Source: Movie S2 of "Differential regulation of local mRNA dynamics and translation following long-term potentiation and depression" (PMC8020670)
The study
The authors use molecular beacons to follow three endogenous mRNAs (Camk2a, beta-actin, Psd95) in living cultured rat hippocampal neurons, at rest and after drugs or chemical treatments that block translation or induce synaptic plasticity.

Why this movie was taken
It is one of the basic recordings, one per mRNA, made before any manipulation. The neurons (about three weeks in culture) were transfected with a beacon against beta-actin mRNA carrying the dye ATTO647N and a quencher; it fluoresces when it binds its target. Single panel, one channel, apparently shown with inverted grey levels (signal dark). Imaged in epifluorescence at 37 °C with a 100x objective; the methods give 1 frame per second for up to 20 min and a field of 133 × 133 µm (130 nm per pixel). No clock or scale bar is visible in the two frames checked; the file seems to repeat frames, so the real interval per movie frame is unsure.

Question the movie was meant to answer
How is the beta-actin mRNA beacon signal distributed in a living neuron, and how does it behave over time?

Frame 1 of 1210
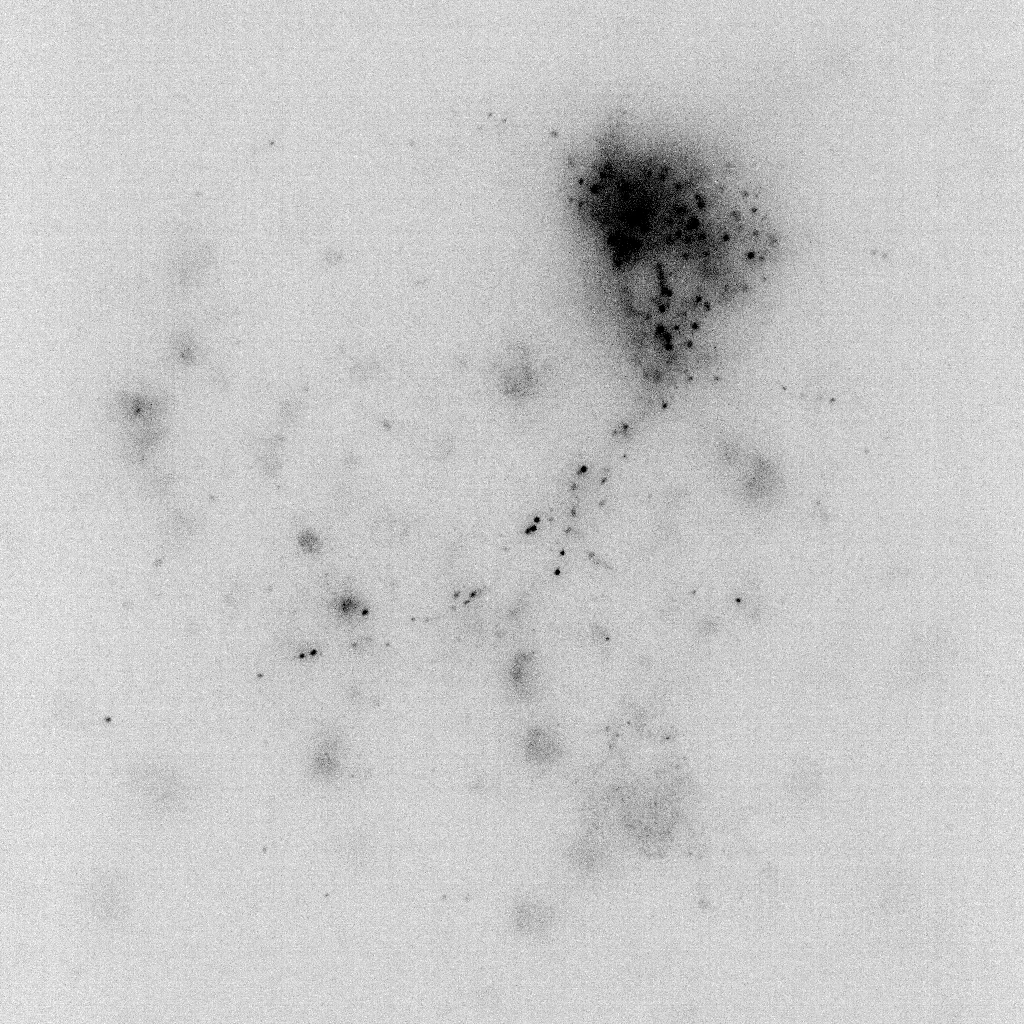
A transfected hippocampal neuron concentrates its beta-actin beacon signal in the cell body and also carries it as discrete puncta far along a dendrite, as expected if mRNA granules occupy both compartments. In neurons generally, beta-actin transcripts leave the nucleus packed with binding proteins such as ZBP1 into granules. Kinesin and dynein carry these along microtubules, and the granules pause or anchor where local translation can supply actin to spines and growing processes. The beacon's dye is quenched until its hairpin opens on the target, so signal should report mRNA. This baseline recording asks where those granules sit and how often they move, before any drug or plasticity stimulus.

At the start, the soma holds most of the signal: a dense mass on one side, possibly nuclear or perinuclear beacon thickened by out-of-focus light, and many discrete puncta in the surrounding cytoplasm. From its tapering pole, puncta line up along what is probably a main dendrite and continue sparsely to about 85 µm from its mouth, some paired or clustered. Their unequal intensities suggest differing mRNA copy number, though focus also matters, and beacon trapped in endolysosomes could look similar. The faint diffuse patches elsewhere are probably out-of-focus neighbouring cells or debris. One frame cannot show export or any direction of travel, nor distinguish moving granules from anchored ones.

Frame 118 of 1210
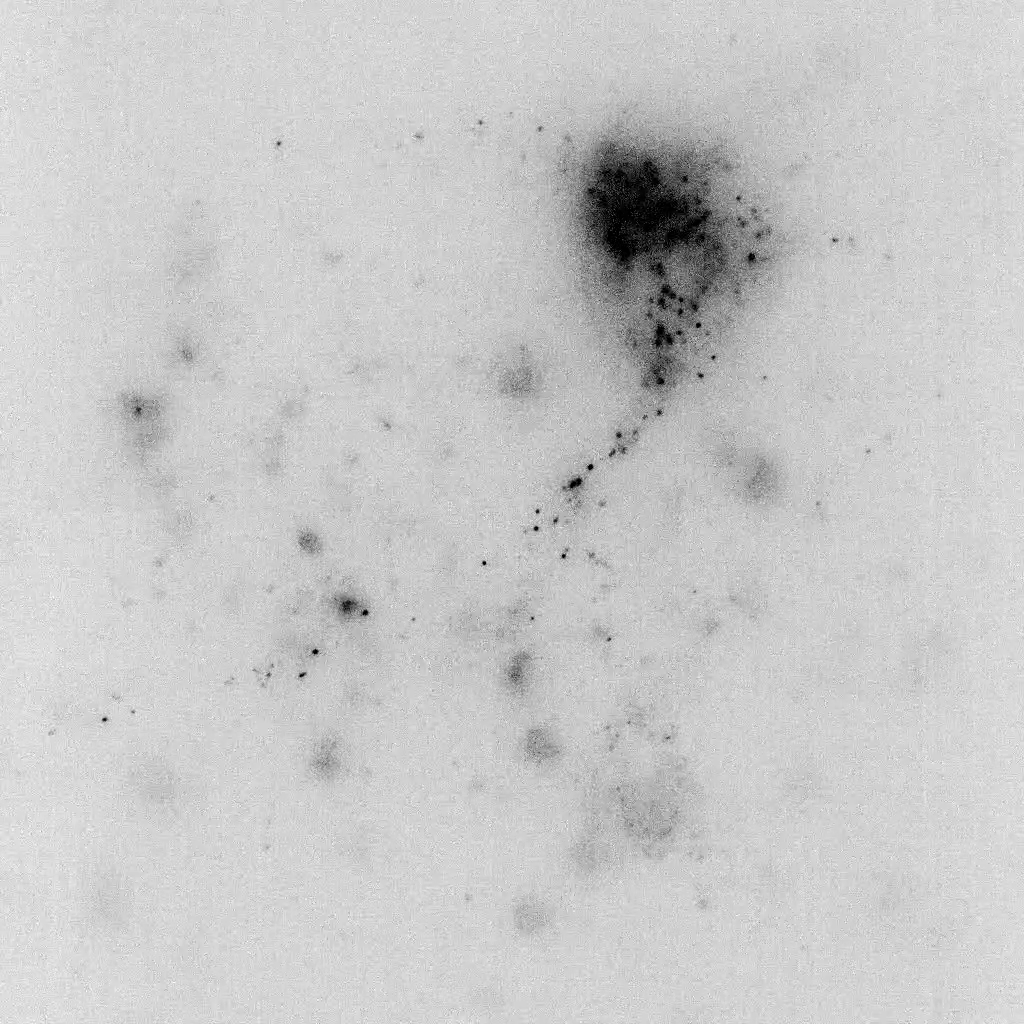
Active transport and anchoring are both at work here: some granules relocate along the neurites while others stay put. In the main dendrite, the clustered puncta near the soma repeatedly separate and regroup along one line. A group midway out left its site at once and hopped successively farther out, about 16 µm within roughly the first 45 frames. That suggests motor-driven runs on microtubules, since diffusion rarely carries large granules so far along one path, though granule identity is not certain between frames. One bright punctum appeared between the near cluster and the distal puncta and then parked, while several distal puncta and a small side-branch cluster barely moved, probably tethered.

Faint puncta also line up along other neurites beside the soma, so beacon signal is not confined to one dendrite. The dense somatic mass persists. No net outward flow is established, and moving endolysosomes carrying beacon could look alike.

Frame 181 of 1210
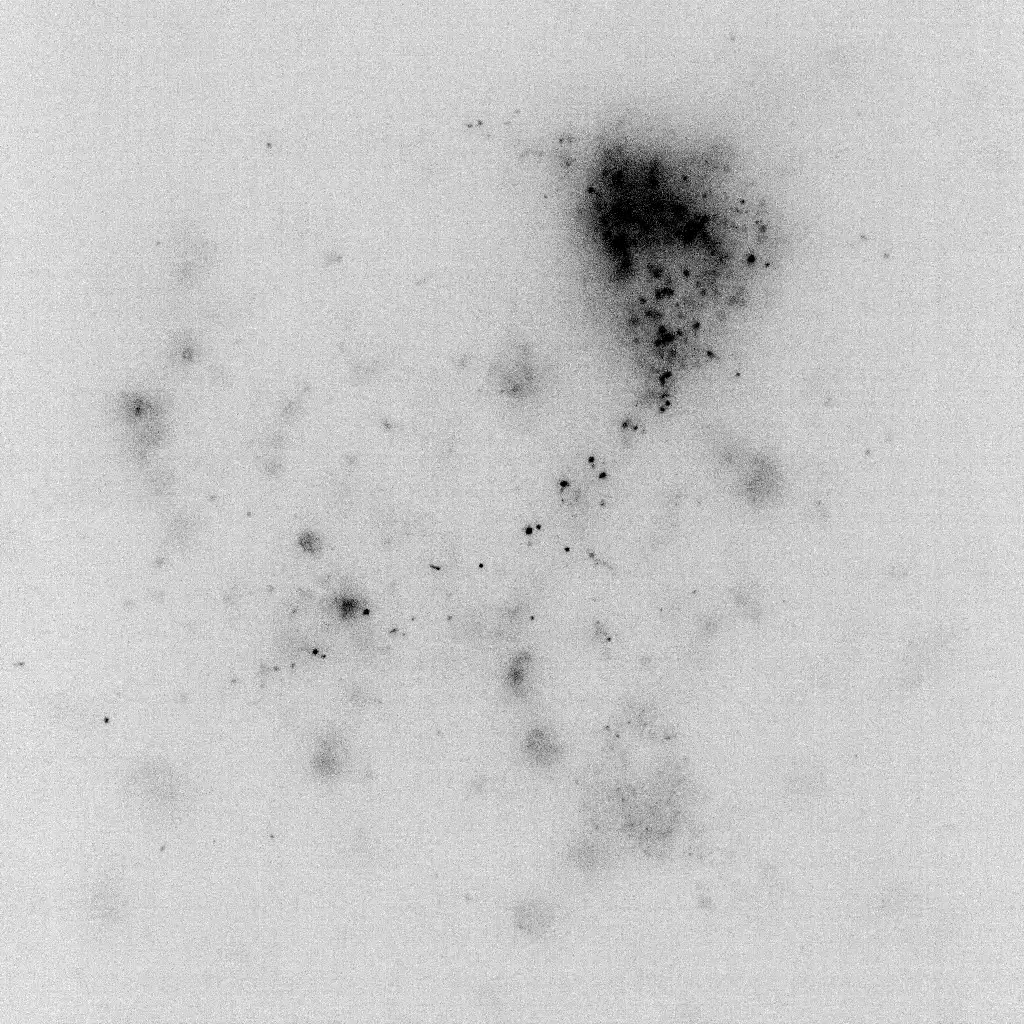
Motors are probably carrying granules in both directions along the main dendrite while their neighbours stay held. Several granules drew up to the punctum parked midway along the dendrite and passed it. At least two kept to the main path beyond, but one diverged, slowed about 6 µm past the parked punctum and lingered several micrometres off that path, probably in the mouth of a side branch. The parked granule hardly shifted, so whatever holds it is specific to that granule, and the track beside it stays open. The diverging traveller stayed elongated even when nearly still, so motion during the exposure cannot be the whole reason; a stretched carrier or two granules end to end is likelier.

Closer to the soma, the bright cluster split: part stayed, another part advanced several micrometres, paused and then slipped back slightly, and late in the interval one granule stepped about 4 µm back toward the soma. Departures both ways from one hold would fit opposing kinesin and dynein, though the small slip could be thermal wobble on a tether. Farther out, one bright granule left its site while several neighbours stayed put. The somatic mass persists, and net export remains unproven.

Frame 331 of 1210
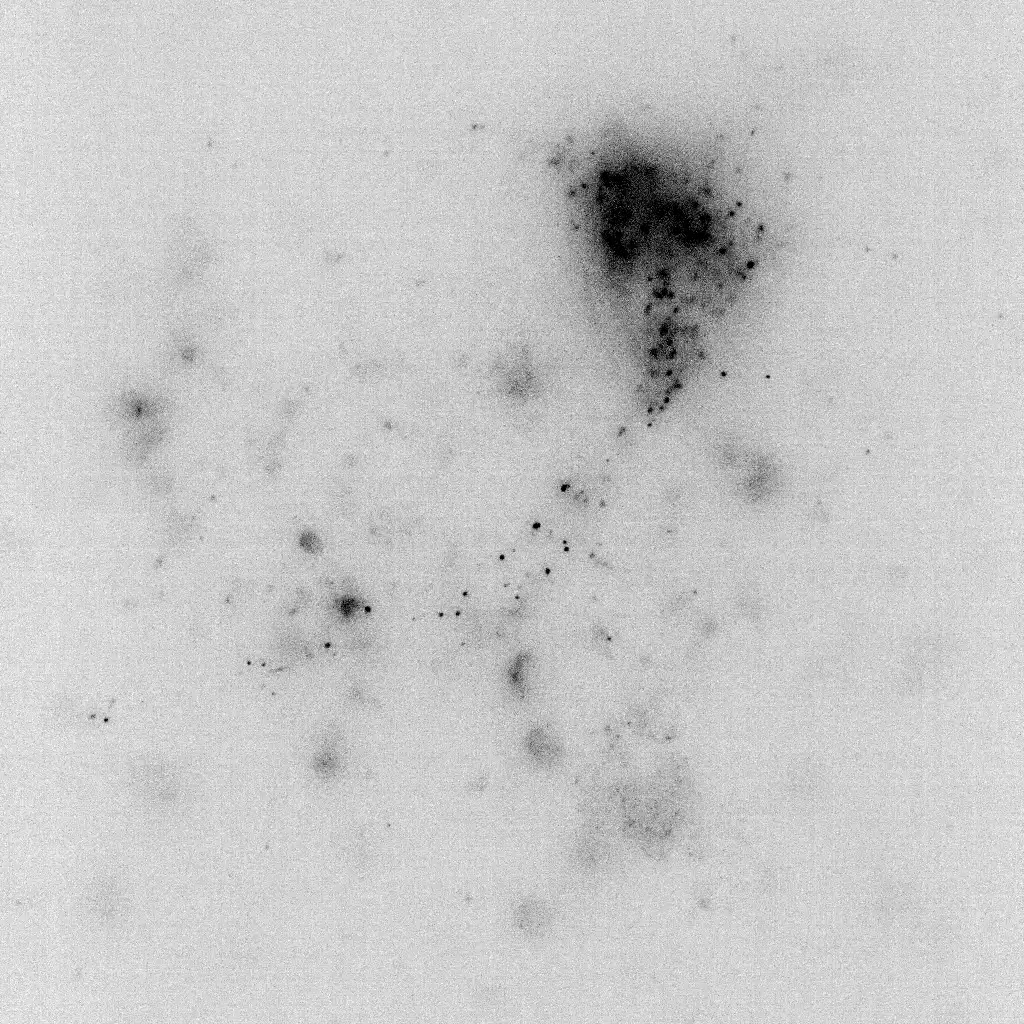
The dendrite's granules are switching between held and mobile states, so anchoring looks reversible, and released granules travel in either direction. Just beyond the soma the main dendrite has fewer bright puncta, while more now lie spread along its middle stretch. That fits a batch moving outward in separate steps, though granule identity is uncertain. One granule slipped a little outward, paused and came back, probably on a loose tether or between opposing motors.

The midway granule that I called parked was released early and moved 4 to 5 µm toward the soma within a few frames, so its hold was a pause. One of the distal pair also shifted about 2 µm toward the soma and then held again, whereas its partner, the outermost punctum and one side-branch punctum kept their places. A few puncta gathered about 8 µm beyond the pair and stayed, and one appeared beside the outermost punctum, perhaps at a shared docking site. Late on, a granule that had lingered in a side branch ran several micrometres farther out along it.

In a neurite beside the soma, puncta came, lingered and left; one of the two there now had run roughly 15 µm inward, the clearest return traffic so far. The somatic mass persists, and net export remains unproven.

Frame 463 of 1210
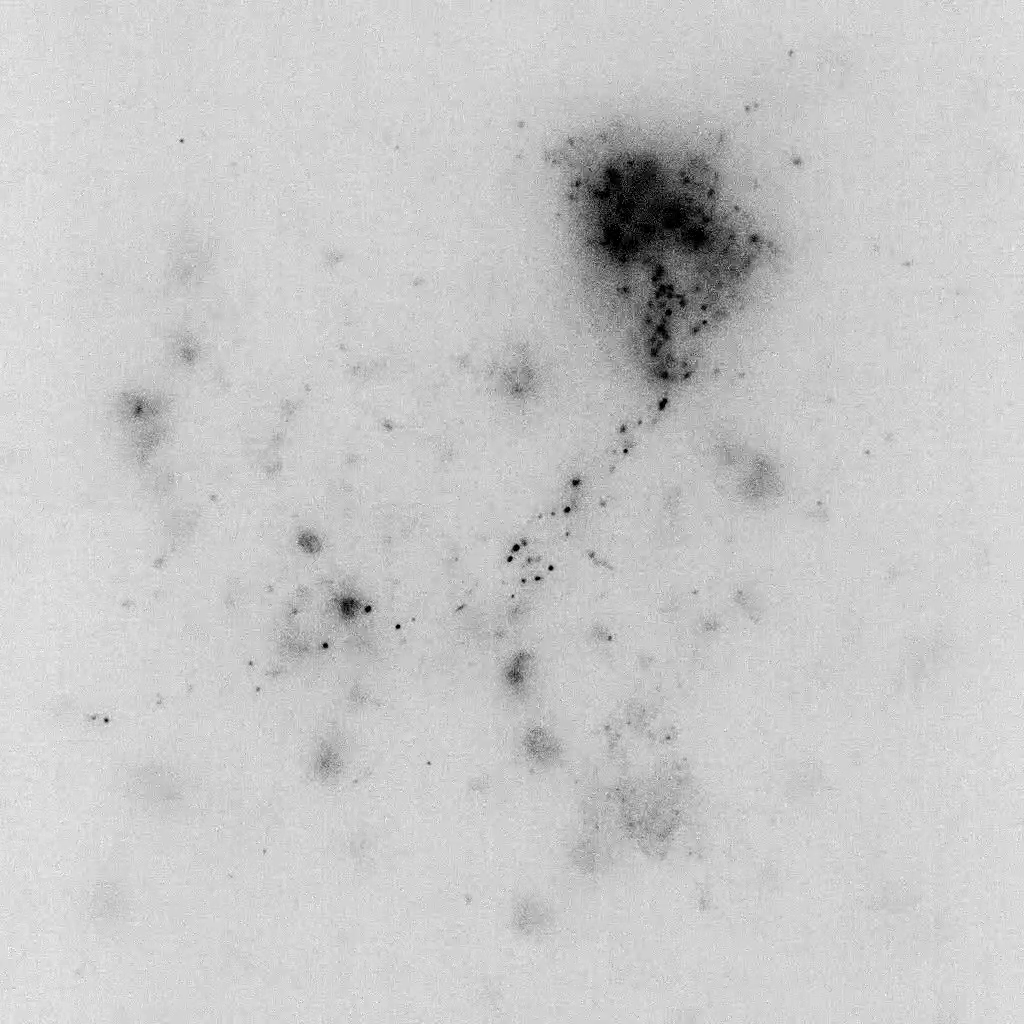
Granules are again travelling inward as well as outward. In the neurite beside the soma, the inner of the last note's two puncta held near the soma while the outer one, after a pause, ran about 6 µm inward and drew up to it; both were then lost at the cell's edge. Likewise, a granule far out in a side branch turned round and ran back into the main dendrite within about 20 frames. This return traffic is probably dynein-driven or kinesin-driven, since dendritic microtubules in mature neurons generally have mixed polarity.

The main dendrite's near stretch has been repopulated. A bright granule settled at its mouth and stayed, and two smaller ones now sit just beyond, so the earlier depletion was temporary. Farther out, granules shuttled and regrouped over a few micrometres, leaving a loose cluster of about six around mid-dendrite. This could be shared docking, but chance crowding is possible.

The group beyond the distal pair has largely dispersed, so that hold was a pause too, while another granule has come to rest on the near side of the pair. The pair itself and the outermost punctum remain anchored. With traffic in both directions, net export still cannot be claimed.

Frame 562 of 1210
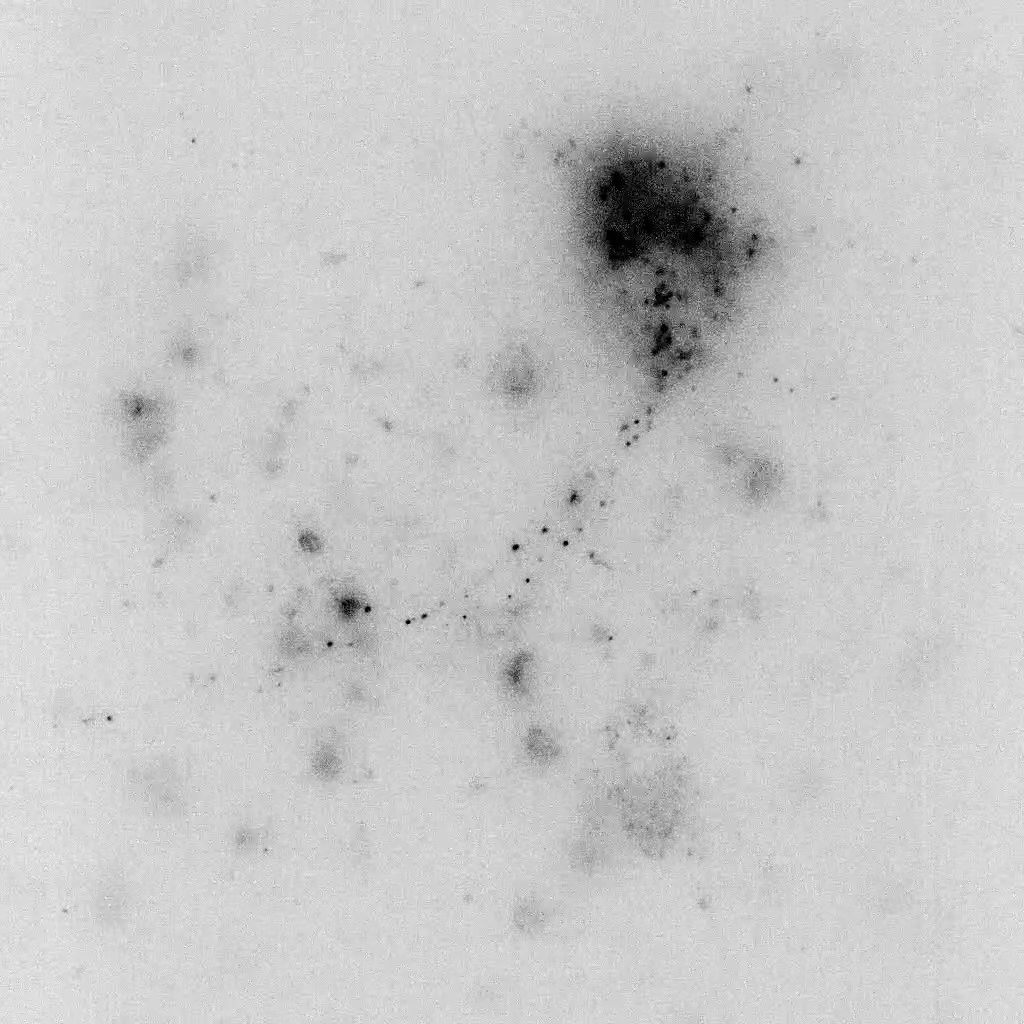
A granule, probably motor-driven, left the mid-dendrite cluster and ran about 13 µm outward within some 35 to 50 frames, then stopped within about 2 µm of the granule that had recently come to rest on the near side of the distal pair. Both stayed close together through several later frames, which makes a local docking site more likely, though chance is not excluded. That host granule had itself drawn back 1 to 2 µm toward the soma before the newcomer arrived; the distal pair and the outermost punctum barely moved. The mid-dendrite cluster loosened, but one bright granule kept its place.

The granule at the dendrite's mouth was held for most of the interval, then dwindled and drew back about 3 µm into the soma, so that hold was also a pause. As it shrank, small puncta bridged the gap to the group just beyond, so some material may also have gone outward.

On the other side of the tapering pole, puncta gathered at the soma's edge. Late on, one moved about 8 µm outward along the neurite there while another came roughly 10 µm inward along the same neurite, so the line of puncta leading away reflects traffic both ways. The somatic mass persists.

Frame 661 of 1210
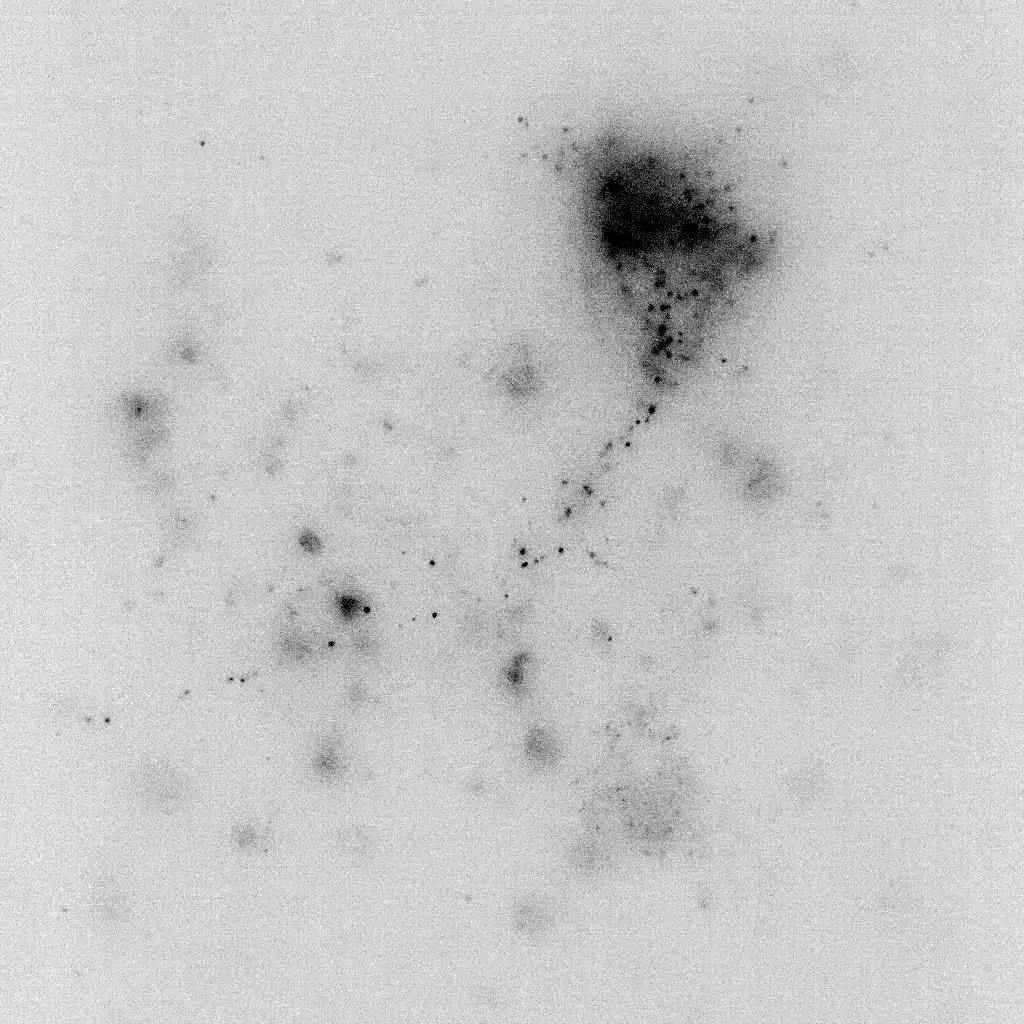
The distal dendrite is again collecting granules where an earlier group paused and dispersed, about 10 µm beyond the distal pair. Two arrived early in the interval, one held for most of it, and at least two puncta later sat slightly farther out. Reuse of this stretch fits a recurring stopping site, perhaps crowded microtubules or a synapse-rich region, though chance remains possible. The docking site I proposed on the near side of the pair looks weaker: both close granules left it together, toward the soma, one going at least 6 µm and the other stopping again after about 3 µm. The outermost punctum stayed put.

Two bright mid-dendrite granules also held within about 1 µm, while others came and went between them. Late on, a bright granule appeared several micrometres off the main path, probably in the side branch used earlier.

The dendrite's mouth emptied and then refilled with a line of puncta, probably fed from the somatic column. In the other neurite, a granule drew about 7 to 9 µm inward to the soma's edge and lingered. Traffic still runs both ways.

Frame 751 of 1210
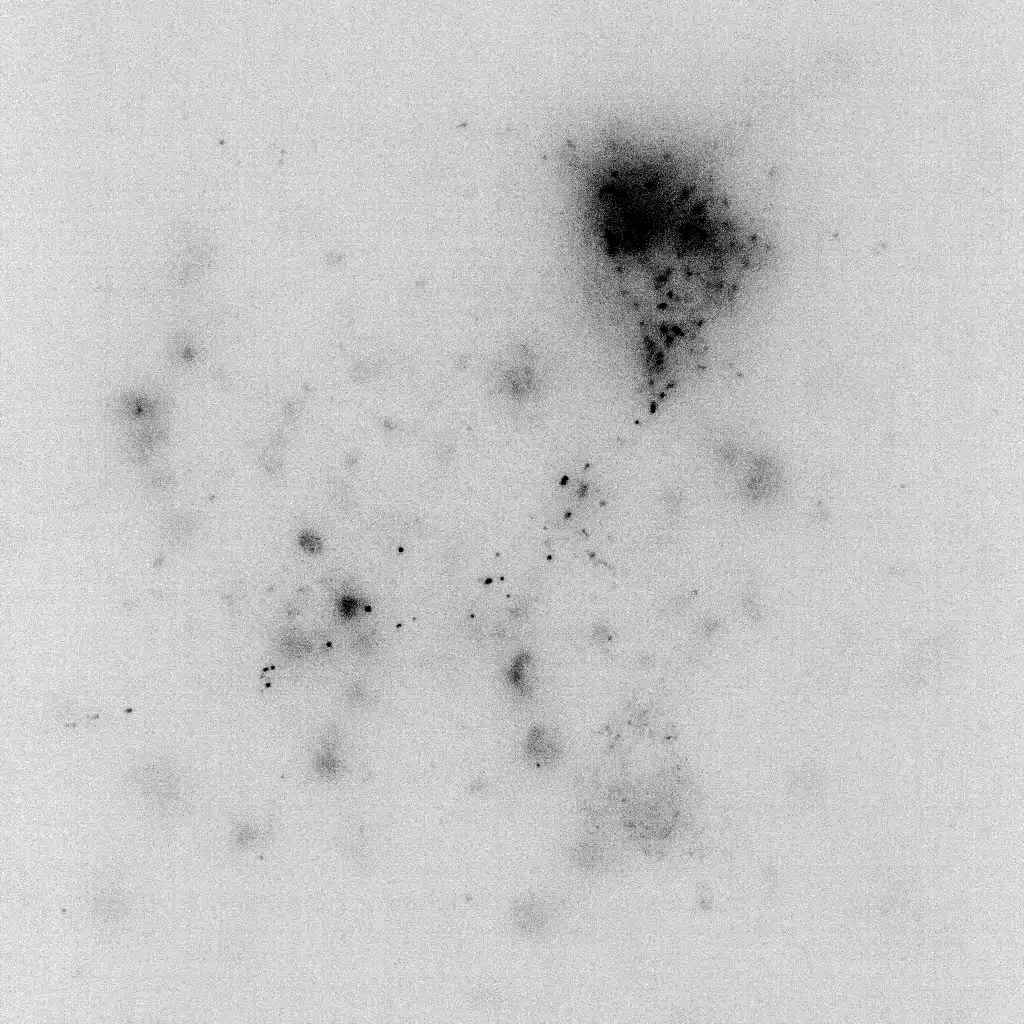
Granules along the main dendrite are being released from holds both in small steps and in long runs. The clearest run began well beyond mid-dendrite: a granule left its hold and travelled about 15 µm outward in roughly 30 frames, crossing the whole gap to one of the distal pair, beside which it lingered for several frames. By contrast, beyond two held mid-dendrite puncta a bright group crept about 5 µm outward with pauses, probably as motors engaged intermittently. One of the held puncta became larger late on, just as a granule resting beside it closed in; the two probably met, though overlap cannot be told from fusion. A granule just outside the dendrite's mouth stayed through most of the interval, then left, so the near stretch has thinned again.

The outermost punctum held early, then one like it sat about 3 µm closer to the soma, so my "anchored" was too strong there. The distal pair still holds. Just beyond it, three puncta now cluster close to the earlier stopping stretch, which strengthens that site somewhat. The bright off-path granule went about 10 µm farther out and then came part of the way back, in keeping with a branch. The somatic mass persists.

